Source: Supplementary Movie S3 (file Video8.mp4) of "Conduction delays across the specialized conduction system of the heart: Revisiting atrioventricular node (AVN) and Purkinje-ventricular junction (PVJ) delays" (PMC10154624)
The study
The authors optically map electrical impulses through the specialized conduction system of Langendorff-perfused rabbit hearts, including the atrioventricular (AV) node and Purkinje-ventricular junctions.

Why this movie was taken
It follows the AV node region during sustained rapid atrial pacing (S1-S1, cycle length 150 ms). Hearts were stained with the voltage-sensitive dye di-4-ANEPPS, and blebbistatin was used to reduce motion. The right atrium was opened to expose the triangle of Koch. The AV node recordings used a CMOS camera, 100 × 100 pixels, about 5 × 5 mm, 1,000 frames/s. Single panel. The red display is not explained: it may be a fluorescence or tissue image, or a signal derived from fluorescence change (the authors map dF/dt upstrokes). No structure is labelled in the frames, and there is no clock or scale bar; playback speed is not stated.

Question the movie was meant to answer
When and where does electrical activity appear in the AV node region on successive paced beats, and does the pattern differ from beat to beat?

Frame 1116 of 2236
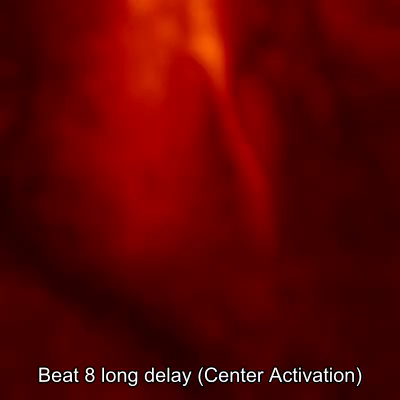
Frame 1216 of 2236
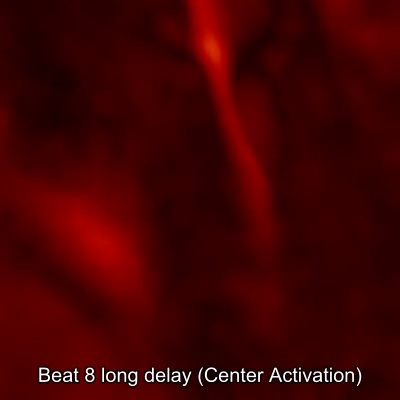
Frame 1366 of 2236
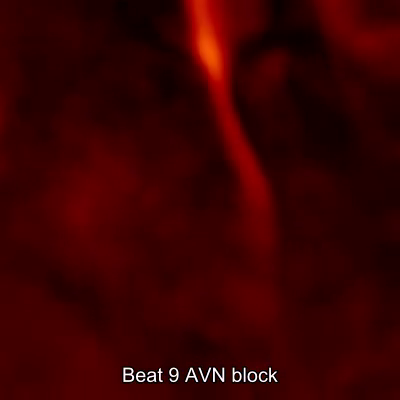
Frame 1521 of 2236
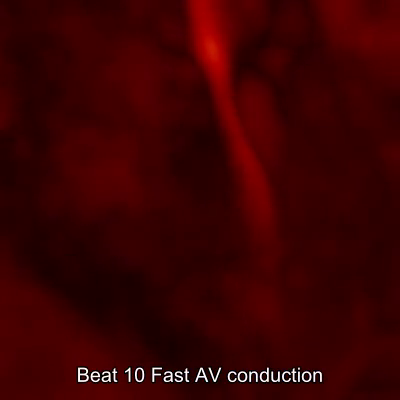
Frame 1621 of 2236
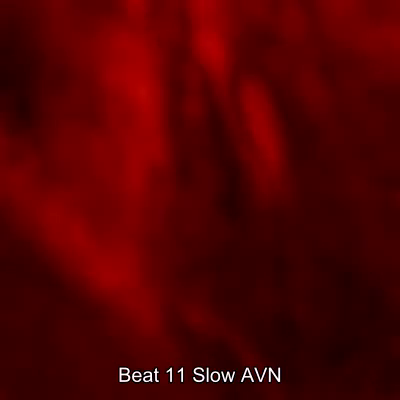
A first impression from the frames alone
Beat 9 may have conducted about 170 ms late, making Beat 10's 'fast' band really Beat 9's. Seen: at frame 1405, about 145 frames after Beat 9's atrial flare and while Beat 10 is still brightest at its entry margin, a compact patch is already lit in the far field, with dimmer tissue between it and the incoming front. The similar early-sweep frame 1852 (Beat 13) shows no such patch. This qualifies Note 13, which found no clearly moving patch beforehand; one frame cannot show movement. Calculated from the notes: successive delays map as 77 to 114, 85 to 128 and 102 to 150 frames, so a delay of 114 extrapolates to roughly 165-170, close to the band's actual time after Beat 9 (about 170). A 20-frame delay for Beat 10 is also out of line with Beats 15 (45) and 6 (54), whose recovery times were only somewhat shorter. Inference: the printed labels 'AVN block' and 'Fast AV conduction' may need swapping, and the second cycle would be 5:4, like the first reading of Beats 4 and 5. Capture or acceleration of a late Beat 9 wave by Beat 10 is an intermediate possibility.

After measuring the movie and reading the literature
A "blocked" heartbeat probably got through late
In one rapidly paced rabbit heart, a node wave labelled as Beat 10's very fast conduction is timed better as the previous beat, labelled 'blocked', getting through about 170 ms late, and Beats 4 and 5 of the same movie look alike; which beat caused each wave was inferred from timing, not tested.

What caused each wave is untested: only stopping the pacing after a Beat 9 type beat could show it. The evidence is timing in one heart and 15 atrial beats.

Each paced beat sweeps in from the right. A slower nodal wave then runs from a patch on the left to a band by the dark boundary, and some are followed 64-72 ms later by a lower-left ventricular flash. The question is which atrial beat owns the wave reaching the band at 1429-1433.

The observation holds. At 1405 the patch is lit with dim tissue between it and Beat 10's front; nothing travels there at 1369-1397. Against the tissue in front, Beat 10's patch ranks first of 15 from -12 to 0 ms, and Beat 5's, slightly lower, from -8 to 0 ms. Without that flank the early start is no larger than in ordinary Beat 3, so it is suggestive only. The later movement from below the patch to the band is clear.

Timing is stronger. In nine unambiguous beats the delay falls smoothly with recovery (leave-one-out error 3.1 ms). Given to Beats 9 and 4, the waves come at 168 and 154 ms against 186 and 157 predicted; given to Beats 10 and 5, at 18 and 5 ms against about 40. All four curved forms predict 35 ms or more for the early reading; only a straight line, with an error of 13.7 ms, allows it. The 10 other nodal waves here take 36-124 ms, and sinus and S1 beats in similar-field movies 37-43 ms. Against this, Beat 9's wave is 18-49 ms ahead of the monotonic curves, which leaves room for help from Beat 10's front, and spontaneous delays in other hearts (Figure 2A) reach down to about 20 ms in total.

The likeliest reading is that 2 of the 3 least-recovered beats (4 and 9) conduct later than one cycle, Beats 5 and 10 fail, and Beat 14 is blocked: 5:4, 5:4, then 4:3 in the node. The ventricle follows 6 of 12 waves under any assignment.

The source partly shows it. Figure 3C, by its intervals Beats 6-11, prints a double peak at 5.83/5.85 s under a box reading 'Absence of His upstroke', while the movie says 'Fast AV conduction'. Figure 3B maps b4 as having no nodal activation; the Discussion mentions one very long delay and possible automaticity. Wenckebach 5:4 and two-level block are known. What is left is a probable relabelling of two beats.

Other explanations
A. Joint event (about 25%): Beat 9 leaves the entry partly depolarized and Beat 10's front triggers or advances it. For: Beat 9 is 18-49 ms ahead of the monotonic curves; template-subtracted mid-node peaks of 168 and 156 are the largest of all. Against: patch contrast leads the front. Summed atrial and nodal signal may inflate amplitude; not excluded.
B. Labels right, Beat 10 (and Beat 5) conduct fast (about 14%). For: longest recoveries; linear fit gives 18 and 11 ms; pacing is near the fast-pathway input; across hearts Figure 2A shows spontaneous A-AVN delays of about 10-41 ms and AVN-His of about 11-32 ms, so a total near 20-25 ms to the band lies at the lower edge, not outside. Against: faster than all 10 other nodal waves here (36-124 ms, mid-node), than sinus and S1; Beat 15 with similar recovery (177) took 43 ms; 5 ms for Beat 5 is scarcely conduction.
C. Automatic nodal discharge (about 5%), raised by the authors. For: nodal intervals 172-220 ms throughout. Against: delay tracks recovery to 2-3 ms.
D. Display, scattered light or splice (about 1%). Against: normal path, survives colormap linearization; double peak printed in Figure 3C. The one 3-frame irregularity is at Beats 8/9.

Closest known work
Nearest opened paper: PMC10154624 (source; opened): same recording, growing step-delay, multilevel block, a 'very long delay' upstroke. What is left as new is only the reassignment of two waves to Beats 4 and 9 with delays beyond the cycle. PMC10036810 (opened, passages): rabbit AV-node model with 5:4 Wenckebach at 125.2 ms pacing, growing AH; simulation; passages read do not state a delay longer than the cycle or a lower 2:1 block. PMC6393571 (opened): alternating Wenckebach from two block levels, upper 2:1 and lower Wenckebach; here the order is reversed. PMC7683664 and PMC11390567 (abstract openings only): very long PR; misread second-degree block. That AV conduction can outlast the atrial cycle ('skipped' P wave) is established clinical knowledge recalled, not found by these searches.

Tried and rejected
Raw summed RGB inflates bright frames; replaced by a linearized colormap. Absolute patch brightness before the front does not exceed all other beats for Beat 10. The parity-matched residual onset failed its null test at the patch, so an earlier claim that the far patch leads the local atrial peak by 8 ms (Beat 10) or over 20 ms (Beats 4/5) is withdrawn; the flank contrast is kept. Five curve forms were compared; the line fits worst. Intermediate frames are not available. The template subtraction leaves false peaks near atrial beats; only waves seen in the waterfall were used.

